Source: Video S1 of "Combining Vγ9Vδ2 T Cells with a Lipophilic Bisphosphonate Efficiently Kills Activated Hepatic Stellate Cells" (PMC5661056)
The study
The authors ask whether human Vγ9Vδ2 T cells, a small subset of blood T cells, interact with activated hepatic stellate cells, which drive liver fibrosis, and whether BPH-1236, a lipophilic bisphosphonate that inhibits the enzyme FPPS, changes that interaction. The stellate cells are the human line LX-2, activated by culture on uncoated plastic.

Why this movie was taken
To follow the contents of T cells and the state of LX-2 cells at the single-cell level during co-culture. LX-2 cells are labelled with CFSE (green, a dye that fluoresces once cut by esterases in the cell) and were pretreated with 5 µM BPH-1236 for 4 h. T cells expanded from blood are labelled with LysoTracker Red (red, acidic compartments, used here to trace lytic granules). Time-lapse confocal, one panel, both colours overlaid on brightfield; one frame every 2 min, printed clock 0:00:00 to 1:10:00 (h:mm:ss). Scale bar 50 µm. No untreated control is shown.

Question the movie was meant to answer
How do the T cells and LX-2 cells behave together over time, where is the red signal, and does the shape or green signal of the LX-2 cells change?

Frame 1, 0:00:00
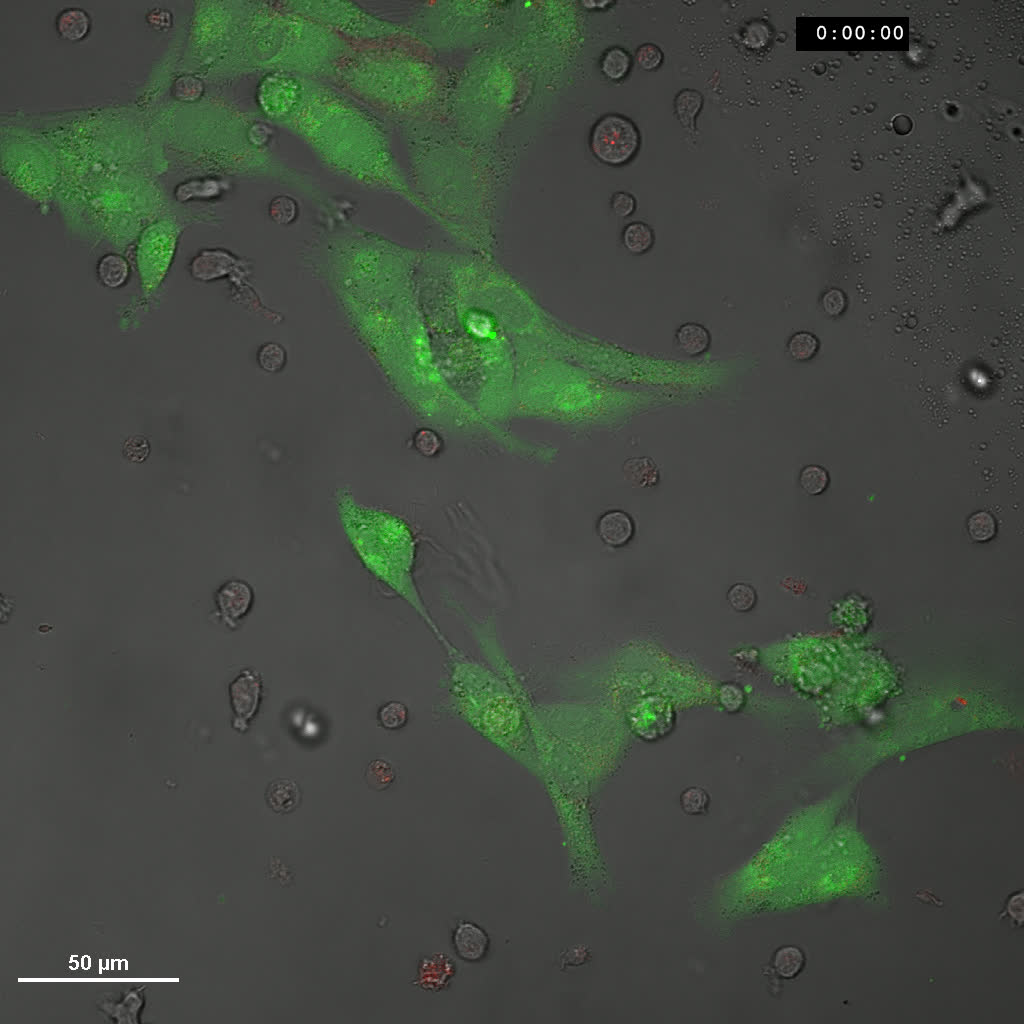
LX-2 stellate cells, the targets, lie spread on the plastic as broad, process-bearing cells, as expected of activated, myofibroblast-like stellate cells. Most hold CFSE throughout the cytoplasm, so their membranes still retain the cleaved dye. Around them are unlabelled T cells, mostly 8-11 µm across, with one of about 15 µm that may be an activated blast. From other work, blocking FPPS makes its substrate IPP accumulate [PMC7348870]; butyrophilins BTN3A1 and BTN2A1 then report this to the Vγ9Vδ2 receptor [PMC10533412]. An engaged T cell normally moves its acidic granules to the contact and releases perforin and granzymes. The movie can test whether drug-pretreated LX-2 cells draw such contacts and are damaged.

At this point engagement looks sparse. Many T cells are round and free of LX-2 cells, while several are elongated with a trailing tail, the shape of crawling lymphocytes. A few touch LX-2 cells or their edges. LysoTracker marks small puncta in some T cells, with no clear clustering at a contact. It also marks LX-2 cells: two spread ones, with no T cell over the spot, each contain one of the brightest spots in the field, and fainter specks lie over others. These are probably the LX-2 cells' own acidic compartments, so LysoTracker signal inside a target is not by itself delivered granules. The LX-2 population is not uniformly healthy: one cell group is already contracted and heavily blebbed, with T cell-sized bodies beside it. Drug toxicity, earlier T cell attack or handling could explain this, and without an untreated control this frame cannot separate them.

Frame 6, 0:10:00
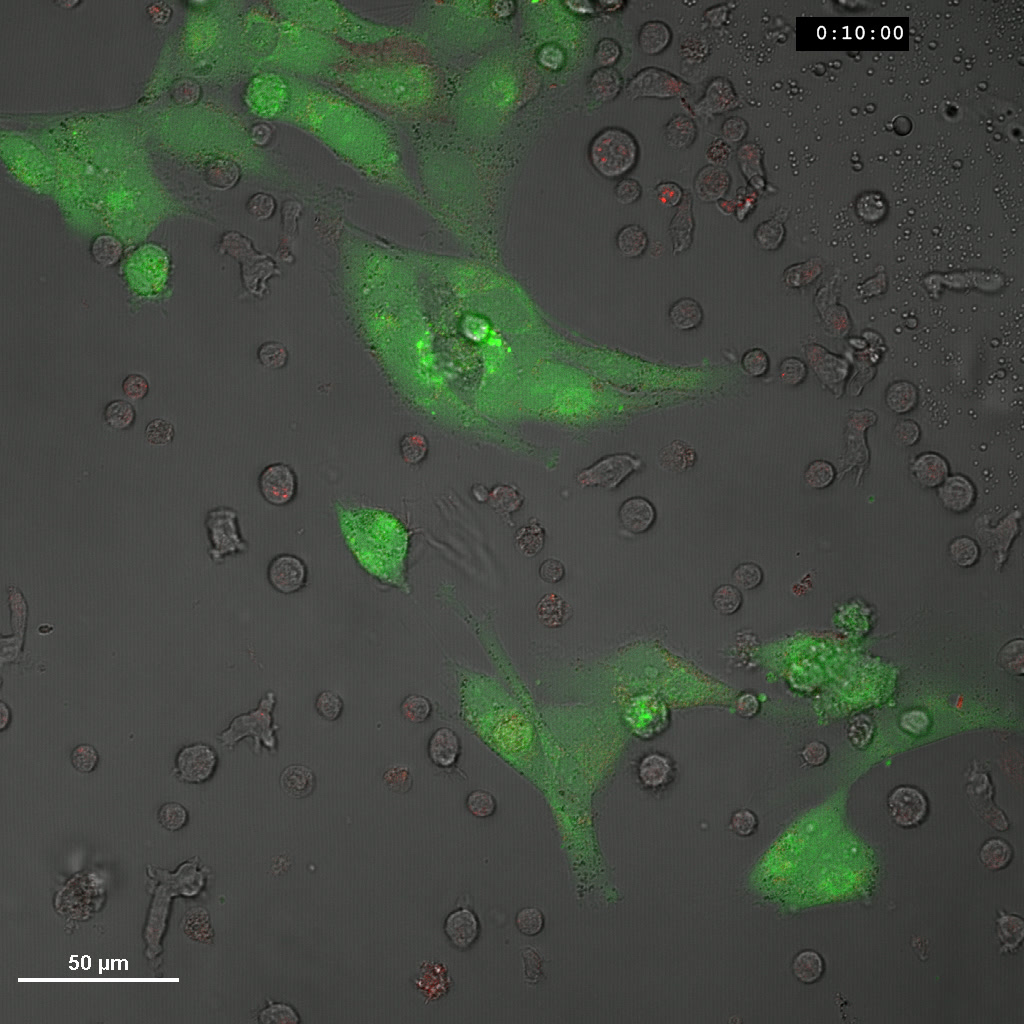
T cells are still settling from suspension, so encounters are becoming possible faster than stable contacts form: blurred cells come into focus, and the newcomers mix round cells with elongated, shape-changing crawlers. A few now lie on or against LX-2 cells, but most remain free. In one free T cell near the central LX-2 group, LysoTracker gathers on one side and shifts around the cell. With no target there, this is ordinary organelle polarity rather than delivery to a synapse.

Several LX-2 cells are withdrawing. The small one at the left group changes from teardrop to sphere, with a T cell close beside it. The isolated spindle cell pulls in its roughly 25 µm process, mostly after 4 min, and the lower cell draws in its outer margin around 6 min. Adhesion loss plus actomyosin pull probably drives this. All three keep CFSE, arguing against gross membrane rupture. The spindle cell has no clear T cell partner, so drug-impaired Rho-family prenylation, normal motility or soluble factors remain possible.

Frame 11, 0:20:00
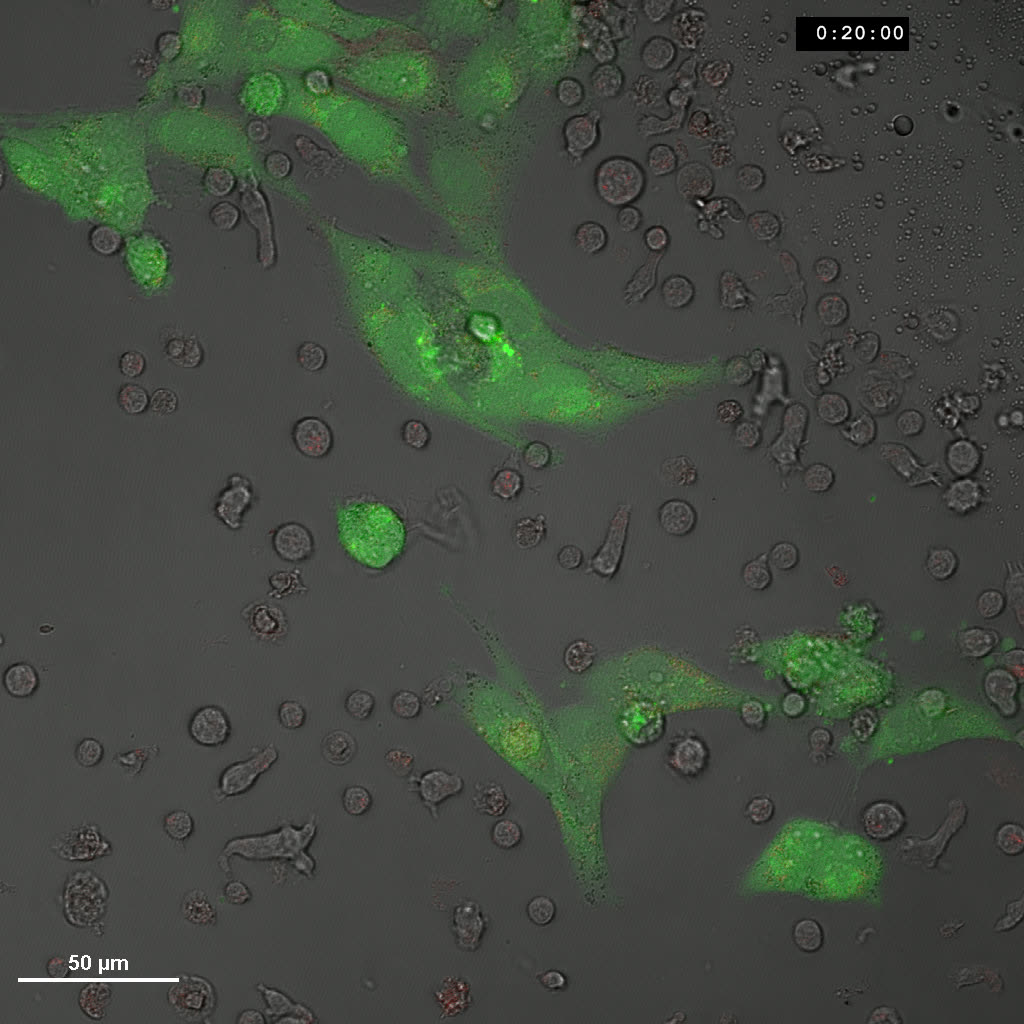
Contraction of the LX-2 cells continues and now breaks contacts between them. The lower cell's cytoplasmic bridge to its neighbour thins from about 14 min and parts near 18 min, leaving fine strands, probably retraction fibres still anchored to the plastic. The isolated spindle cell goes from lemon-shaped to nearly round, and the left group draws in its pointed margin. Cortical actomyosin tension outpacing adhesion fits all three. They still hold CFSE, with no sudden loss that would suggest lysis; the rounded cell's brightness probably reflects its greater thickness.

Some T cells now keep their contacts. One remains wedged between the left group and its small rounded cell, and another arrives at the central group's lower edge around 14 min and stays. A crawler repeatedly reshapes and turns before reaching T cells at the upper-left LX-2 border. LysoTracker shows no sustained clustering at these contacts, so adhesion is supported but granule delivery is not. The spindle cell rounds without an obvious attached T cell, keeping a direct drug effect plausible.

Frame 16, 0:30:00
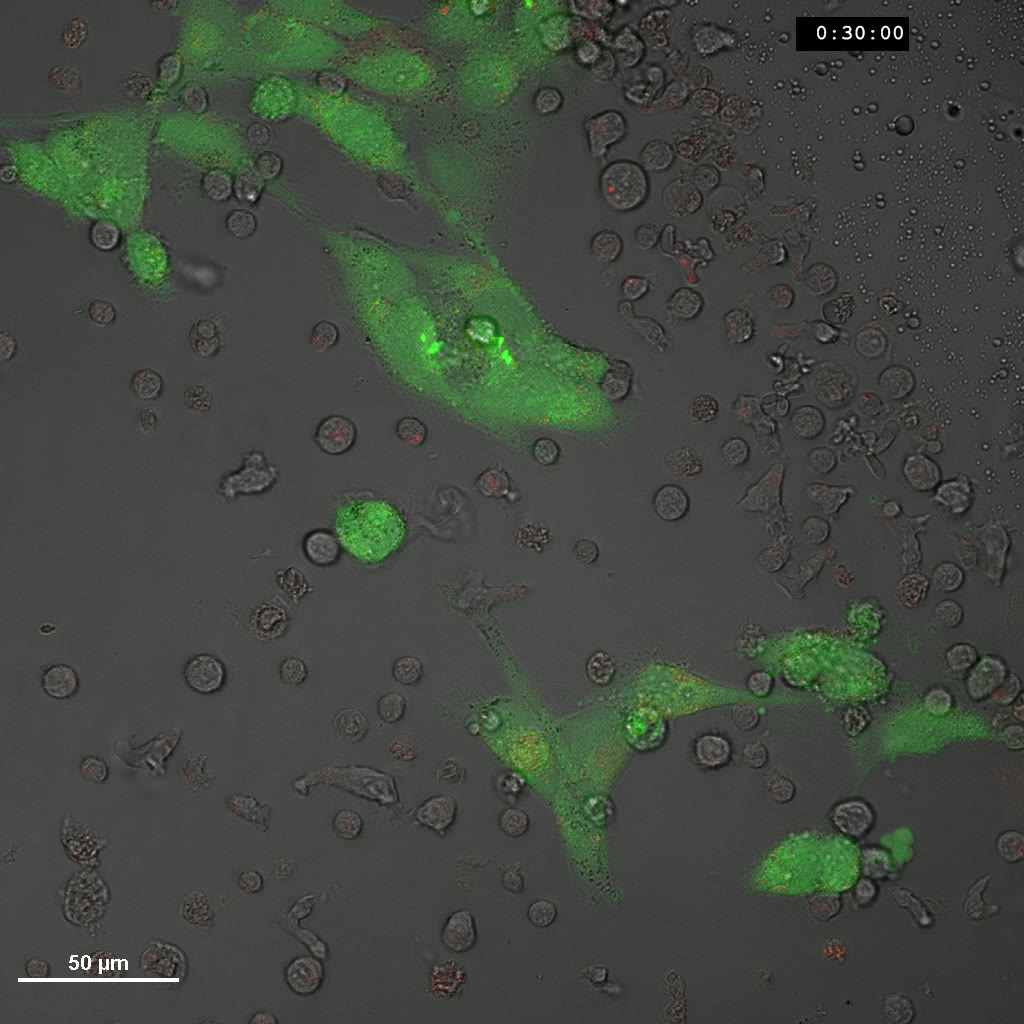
T cell contact now comes just before abrupt changes in two LX-2 bodies, the strongest hint so far of attack. At the already contracted lower body, a crawler and the large round T cell reach the margin by 22 min. By 26 min a CFSE-filled bleb bulges out beside these T cells and the body itself shows two lobes, so it may be two cells pressed together; the bleb becomes lobed by 30 min. Local detachment of the membrane from its cortex, driven by cytoplasmic pressure, would explain it; perforin damage or early apoptosis are possible triggers. Body and bleb keep CFSE, so gross lysis has not occurred.

The central group loses its roughly 30 µm process between 22 and 24 min, after a T cell had touched its tip from about 18 min and others joined. One stays on the blunted edge, which is already rough at 24 min. Such speed suggests sudden adhesion release under stored tension.

LysoTracker shows no clear clustering at either contact, and the large T cell on the lower body has almost none in this plane, so granule delivery remains unproven. The rounded spindle cell gains a T cell partner only around 24 min, so that contact cannot have caused its rounding.

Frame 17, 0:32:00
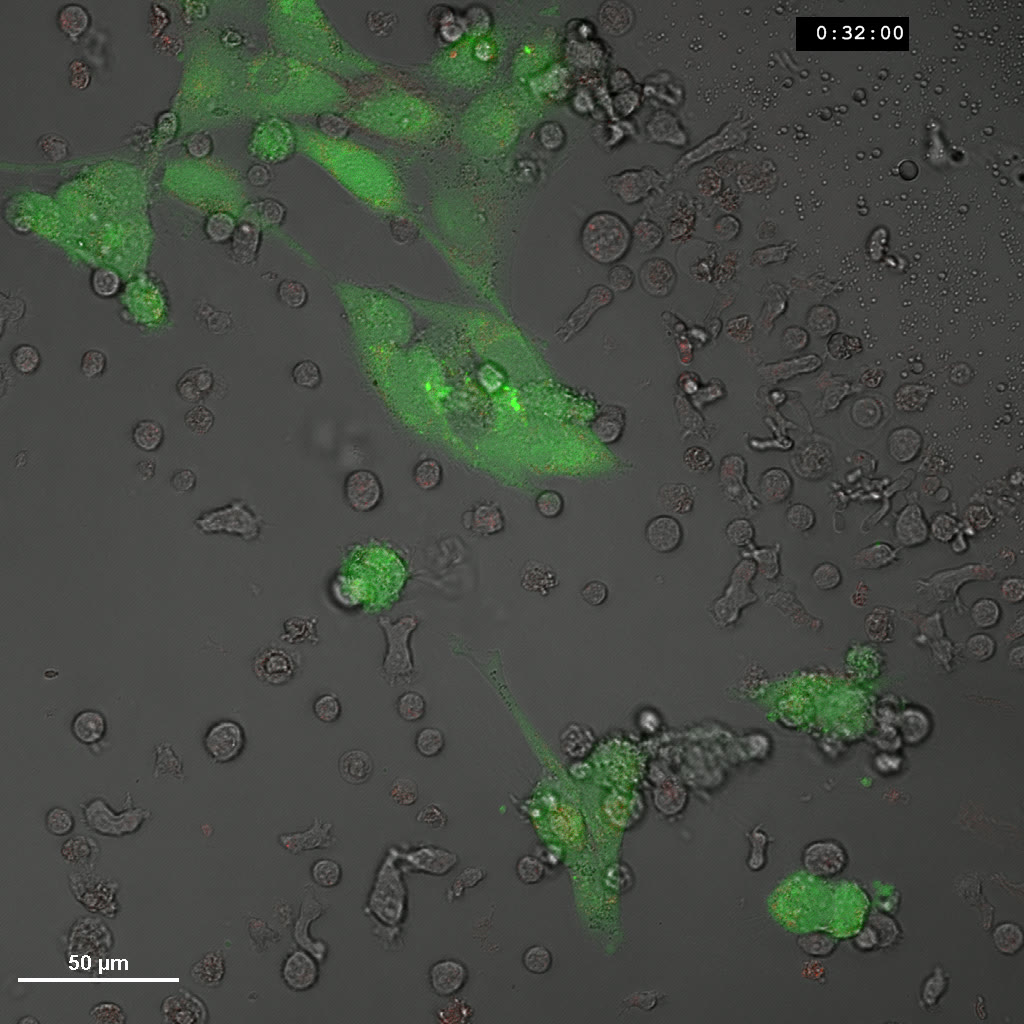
Several LX-2 cells look more damaged than at 0:30, but this step is a poor clock. The whole field shifts by about 14 µm and few free T cells can be matched to their earlier places, so a disturbance or a longer unrecorded gap is possible. In the lower multicellular group, the right-hand cell and its process no longer show CFSE, and a granular, blebbed, nearly CFSE-negative mass ringed by T cells lies in their place. Permeabilization, with perforin one plausible cause, would release the dye and leave such a remnant. Yet much of the mass is blurred and seems to stand above the plastic, where a confocal section could miss dye it still holds, and its identity is inferred from its neighbours. The rest of the group has contracted into rough, CFSE-holding bodies. The spread LX-2 cell once beside that process has gone from view, through retraction, detachment or lysis.

Elsewhere LX-2 cells clearly hold CFSE while contracting. In the central group, the lobe beside the persistent T cell becomes more heavily blebbed, and the rounded spindle cell, its T cell now overlapping its margin, also has a knobbly surface. The lower body rounds into two lobes as its bleb breaks up.

LysoTracker shows no tight clustering at these contacts, so granule-mediated killing remains an inference.

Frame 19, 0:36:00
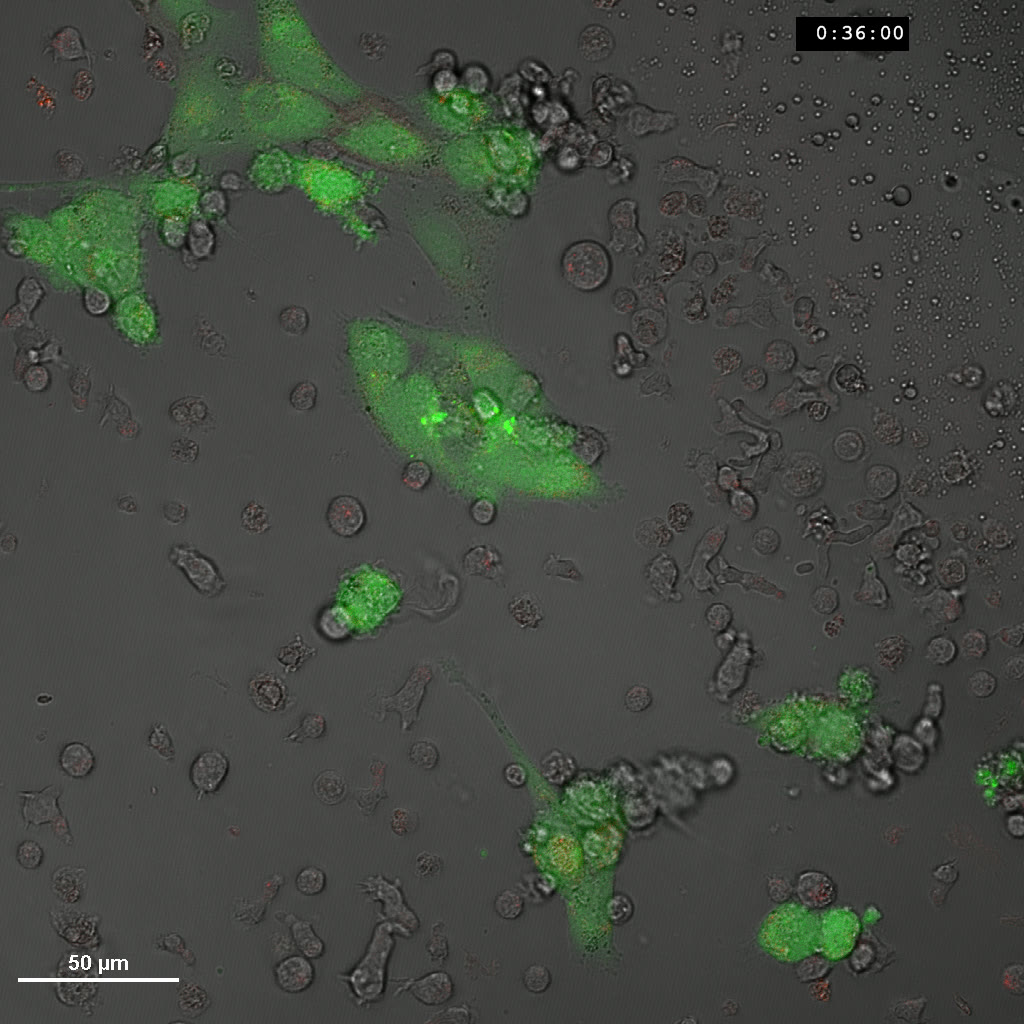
Contraction now spreads into the upper LX-2 sheet, and again it follows T cell contact. Two spindle cells still have their long processes at 34 min, each with T cells lodged at the process base. By 36 min both processes are gone and the bodies are compact. The brighter one, once linked to the central group, is ragged with blebs, some beside the T cell at its retracted end. Abrupt adhesion release under actomyosin tension fits this speed; perforin damage or early apoptosis could be the trigger. A third cell, beside the upper T cell cluster, also contracts and roughens. Near the lower group, a rounded, blebbed, CFSE-bright cell comes into view at 34 min close to where the missing spread cell lay, so that cell probably contracted rather than lysed.

These cells keep CFSE, so they have changed shape without gross lysis. The CFSE-negative mass blurs further while its neighbours stay sharp, probably lifting off the plastic, so its lack of signal may partly mean that it lies outside the optical section.

LysoTracker now gives a first hint of polarity at a contact. In the large T cell on the lower two-lobed body it forms a looser pool at 34 min and lies on the side facing the LX-2 lobes at 36 min. In one T cell below the central group, it lies mainly on the side away from the LX-2 cell. One polarized contact is compatible with a lytic synapse, but it does not show release.

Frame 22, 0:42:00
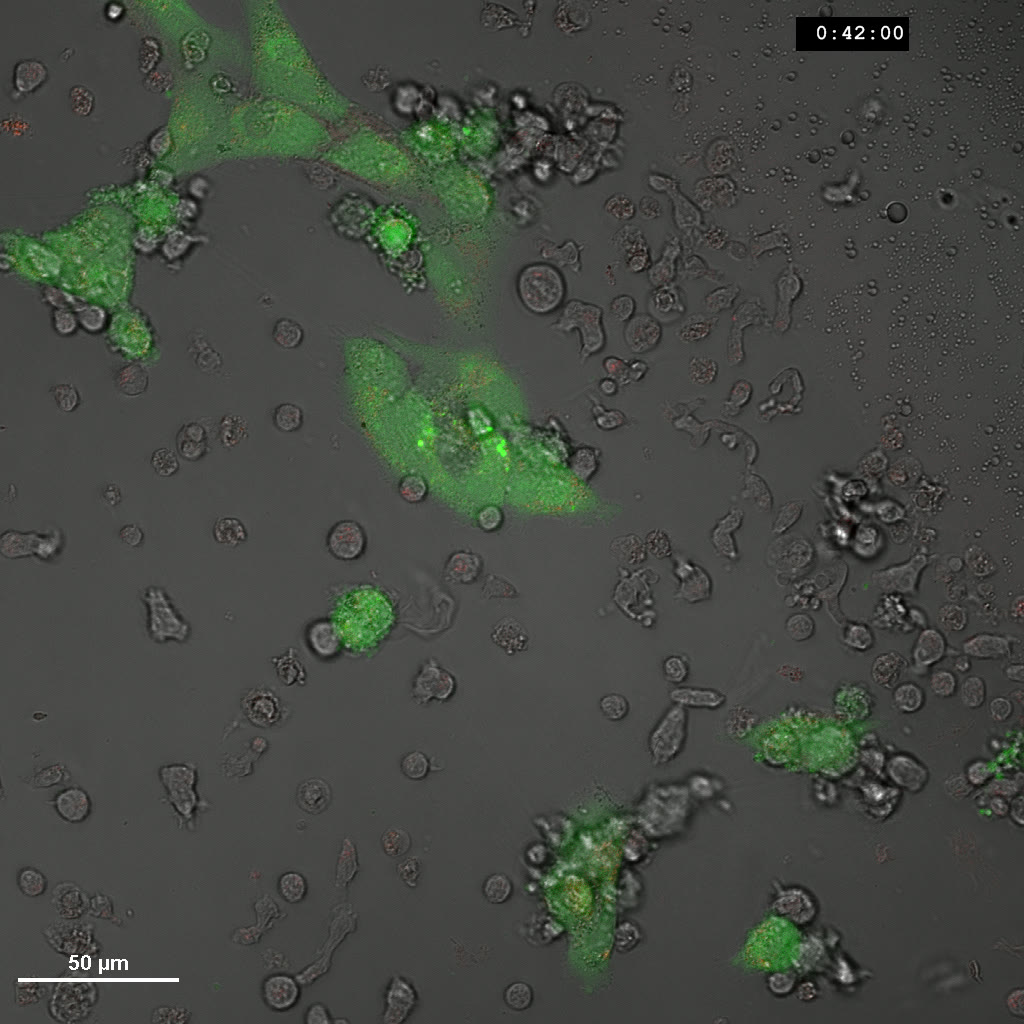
LX-2 cells round up further and lift from the plastic, but loss of membrane integrity cannot be read safely here. In the upper sheet, the left of two contracted, blebbed cells fades over 40-42 min, and its partner appears as a bright core with dimmer blebs. At the same moment the flat sheet brightens, so the optical section has probably moved nearer the plastic, below tall rounded bodies. The pair also shifts about 20 µm, so its anchorage has weakened. In the lower two-lobed body, the lobe beside T cells blebs by 40 min and shows almost no CFSE at 42, while the other lobe keeps it, which supports two separate cells. The dim lobe is also blurred, so lifting could explain its loss as well as leakage from perforin damage or late apoptosis.

The lower group's roughly 45 µm process persists to 40 min and is gone by 42, although a section nearer the plastic should favour seeing it; this retraction is therefore real, and the upper cells of the group become ragged with it.

Before the lobe blebs, the large T cell on this pair still holds its LysoTracker pool on the side facing it at 38 min; the pool is much weaker at 40. That order fits granule delivery, but movement out of focus would look the same. The rounded spindle cell keeps CFSE after some 18 min of contact, and the central group stays largely spread, so contact alone does not ensure rapid lysis.

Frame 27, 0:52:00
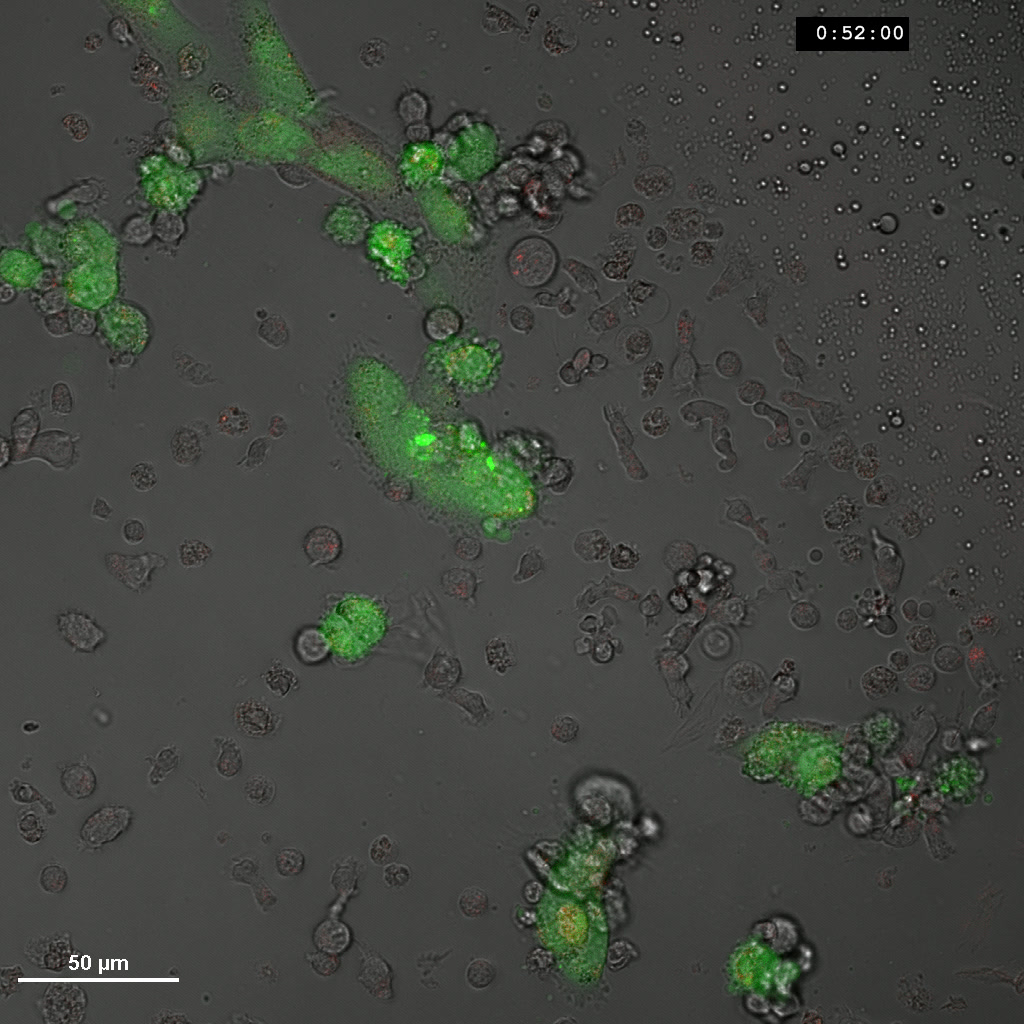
The LX-2 cells mostly contract and separate now, while keeping their membranes sealed. In the central group, the upper lobe is still spread at 44 min, rounds by 46 and is a blebbed sphere, nearly detached, by 48. A T cell reaches its free side only around 48-50, so that contact did not trigger it; T cells already on the group's flank, or the drug, might have. The group's pointed tip beside those T cells also retracts by 48 min and later bulges. The left group, long in T cell contact, is still a triangle at 44 min, blebs and sheds small CFSE-filled vesicles at 46-48, and has broken into rounded bodies by 50. Actomyosin tension with failing adhesion fits all of these. Its small lower body swells and dims by 52 min, a possible start of leakage.

In the upper contracted pair, the left cell shows CFSE at 46 and 52 min and little at 48-50. Lost dye cannot re-enter, so the changing optical section explains at least part of such fading, and this cell is still sealed.

The rounded spindle cell retains CFSE after about 28 min of contact. LysoTracker forms a bright pool at 46 min in one T cell wedged between the lower group and the mass attached to it, but this pool is not clearly turned toward the CFSE-holding cells and is lost from view by 48. Puncta mark T cells in the upper cluster, most of them away from the LX-2 surface.

